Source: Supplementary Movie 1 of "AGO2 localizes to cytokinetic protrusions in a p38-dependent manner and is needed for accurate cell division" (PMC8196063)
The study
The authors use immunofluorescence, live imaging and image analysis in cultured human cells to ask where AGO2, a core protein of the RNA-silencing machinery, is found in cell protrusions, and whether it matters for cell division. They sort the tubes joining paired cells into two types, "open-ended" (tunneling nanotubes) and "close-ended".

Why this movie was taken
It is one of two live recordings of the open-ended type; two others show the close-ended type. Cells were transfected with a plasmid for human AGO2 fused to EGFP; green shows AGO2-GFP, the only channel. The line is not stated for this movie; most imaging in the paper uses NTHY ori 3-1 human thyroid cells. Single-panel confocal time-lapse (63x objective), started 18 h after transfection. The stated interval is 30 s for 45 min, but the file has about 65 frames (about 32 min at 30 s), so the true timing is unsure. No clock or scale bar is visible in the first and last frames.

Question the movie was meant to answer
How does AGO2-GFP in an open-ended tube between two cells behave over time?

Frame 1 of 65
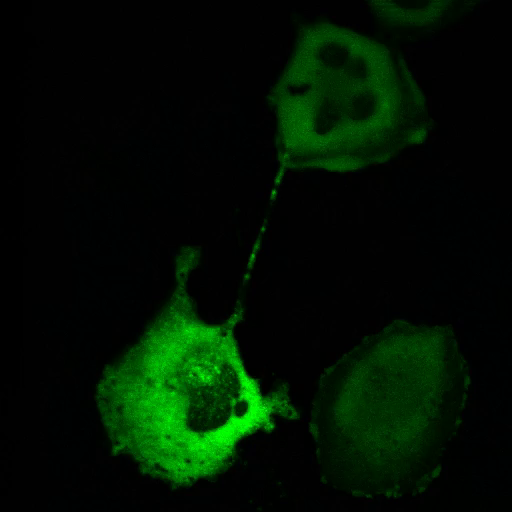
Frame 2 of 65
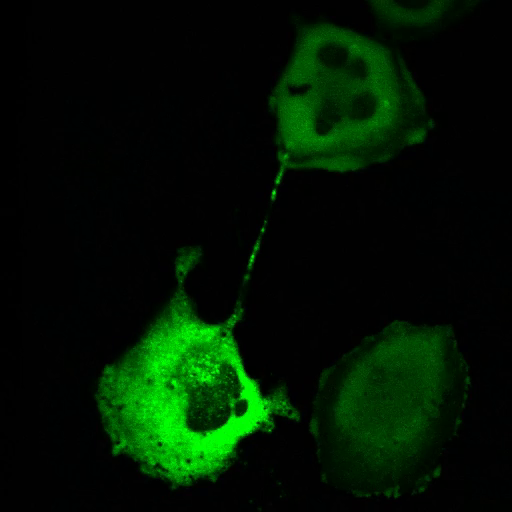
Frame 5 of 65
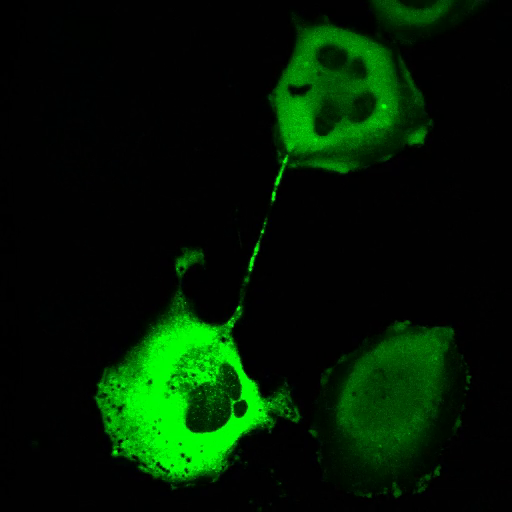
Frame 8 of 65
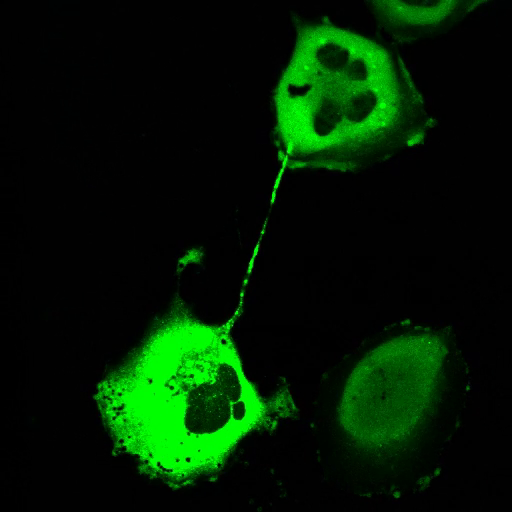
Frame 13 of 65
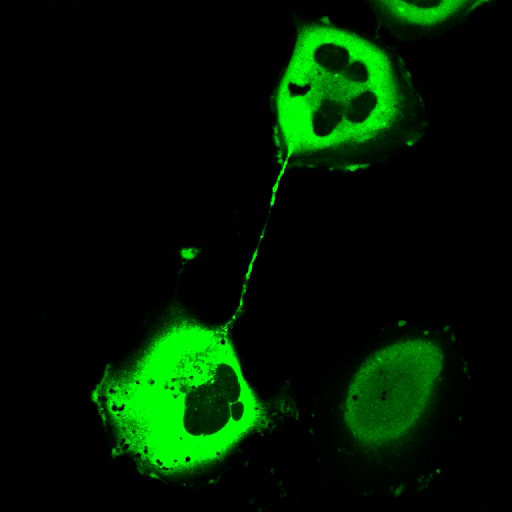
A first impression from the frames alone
AGO2-GFP beads creep almost entirely toward the brighter cell, and the drift is faster nearer that cell. Seen: the beads keep their order and drift toward the lower, strongly expressing cell. From frame 13 to 21 the lower stretch moves further than the middle cluster, which moves further than the beads near the upper cell. No bead is followed the other way across the tube. Inference: a speed gradient that rises toward one cell is not expected from one rigid load or from whole-tube drift. It fits inward flow or reeling-in by the lower cell combined with stretching. If it is actin retrograde flow, the tube's cytoskeleton would be polarised toward one cell, and the beads would be returning to the likely source cell rather than being exported.

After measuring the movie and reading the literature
Contents of cell-joining tube creep one way
In one thin tube joining two cells, the green AGO2 blobs keep their order and creep toward the brighter cell, and blobs nearer that cell move faster, as if the tube's contents were being drawn in and stretched.

What cannot be tested comes first. This is one tube in one movie with one fluorescent protein; there is no actin, membrane or free-fluorophore marker, and the only other open-ended movie has too little bead contrast. So what carries the beads, and whether anything is specific to AGO2, stays open.

The paper says AGO2 shows 'flow and motility across the tube' and links this to RNA exchange. The first reader saw a creep toward the brighter, lower cell, faster near that cell. That observation holds. On an arc-length kymograph, 8 of 8 tracked features end nearer the lower cell, and none overtakes another. In frames 9-21, 7 of 7 features above the base are faster the nearer they lie to the lower cell, from 0.55 to 1.79 px/frame; the eighth, at the base, falls to 0.84. The upper cell and junction hardly move, and the measure recovers an imposed shift.

The gradient is not simple. It has a plateau in mid-tube even in the fast phase, nearly vanishes in frames 21-30, and late in the movie the middle is almost still while both sides move. Backward steps are rare in most of the tube (0-4%) but reach 16-20% near the upper cell, where a kink accounts for some.

Speeds also surge together, in part. They peak in frames 14-16, and 6 of 6 pairs of non-overlapping stretches correlate above a shifted null. But when mid-tube paused in frames 21-30, one bead near the upper cell and the stretch near the lower cell did not. The coupling is loose.

Kept order, correlated speed and speed set by position are not expected of cargo on independent motors. They fit a stretchable column drawn into the lower cell. The lower nucleus is nearly still during the surge, while a vacuole at the base is seen by eye to move inward. Two overlapping protrusions, one from each cell, would explain the quiet upper and middle parts and remain a real rival.

Actin retrograde flow is plausible: it carries particles inward on filopodia (PMC2518865) and pulls on nanotubes (PMC10711657). In pulled axonal nanotubes the gradient is reversed, fastest at the tip (PMC13578904). That beads are 'returning to the source' is unsupported, since both cells express the protein.

Fig. 1f colours this movie by speed but shows no direction or gradient. The midbody movies show no such chain. This is a sound measurement in one tube, and a caution against reading its bead motion as AGO2 transfer. LifeAct, a membrane dye, free mCherry and blebbistatin would decide.

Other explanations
1. Membrane or cytosol swellings carried by lipid or cytosol flow, AGO2-GFP only filling them. For: elongated blobs joined by thin segments; membrane mechanics can give beads (PMC7018976, abstract only). Against: nothing here; compatible with the same inward pull. About 0.5 as the identity of the beads, not exclusive of the best explanation.
2. Two overlapping protrusions, one per cell, the upper part quiet or reversing and the lower flowing into its own cell. For: reversals concentrate near the upper cell (16-20% v mostly 0-4%); the plateau in frames 9-20; s=66-90 almost still while s=114-162 moves in frames 45-61; B and C behave differently in frames 21-30. Against: upper and lower stretches still correlate (r 0.36-0.56). About 0.25.
3. Independent motor-driven AGO2 cargo. For: some beads change speed separately in frames 21-30. Against: order kept, no passing, correlated speeds. About 0.08.
4. Stage or cell drift. Against: upper cell and junction nearly still. Under 0.05. Uneven frame timing could not make the spatial gradient; it could add to the surges, but parts of the tube did not pause. About 0.05.
5. Bending or re-focusing: may explain the upward split in frames 31-43, not 28-30 px displacements along a tube whose x at fixed y changes by only a few px.
6. Lower cell moving away: contributes after about frame 30-50, but the fastest drift precedes it.

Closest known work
Nearest opened: PMC8196063 (source): same movie, 'flow and motility', no direction or gradient found. 
PMC2518865 (opened, passages): HPV-16 particles move along filopodia and retraction fibres toward the cell body at the actin retrograde-flow rate; blebbistatin and cytochalasin D stop it. Same: directed inward drift on a thin protrusion. Differs: outside particles, not a tube between two cells, no gradient in passages read.
PMC10711657 (opened, passages): optically pulled nanotubes; force peaks when retrograde flow outcompetes polymerisation; frictional coupling of the TNT actin bundle to the cortex discussed. Same: inward pull on a nanotube. Differs: held by a trapped bead, no AGO2, no bead chain.
PMC13578904 (opened, passages; 2026): pulled axonal nanotubes; actin retraction fastest near the tip, nearly zero at the base, myosin II independent. Same: speed depends on position. Differs: opposite gradient.
PMC13410376 (opened, passages): amoebal nanotubes with gondolas; nothing on gradient in passages read.
PMC7018976, PMC6334941, PMC11011538, PMC6689027: openings only.
Left as new: a kymograph-measured one-way drift with speed rising toward one cell in one intercellular AGO2 tube.

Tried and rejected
First kymograph used a wrong guide line and missed the lower tube (redone). Automatic vacuole tracking lost the target twice; only the visual reading is used. Phase correlation on a faint fibre, base patch and saturated nucleus is unreliable and not used. Tube brightness (falls overall after about frame 7) is not interpreted because of gain, focus and bleaching. Whole-tube synchrony rejected as too strong: bead B and s=150-174 did not pause in frames 21-30. Uniform strain rejected: gaps widen unequally and profiles are non-monotonic. Movie 2 too featureless to test.

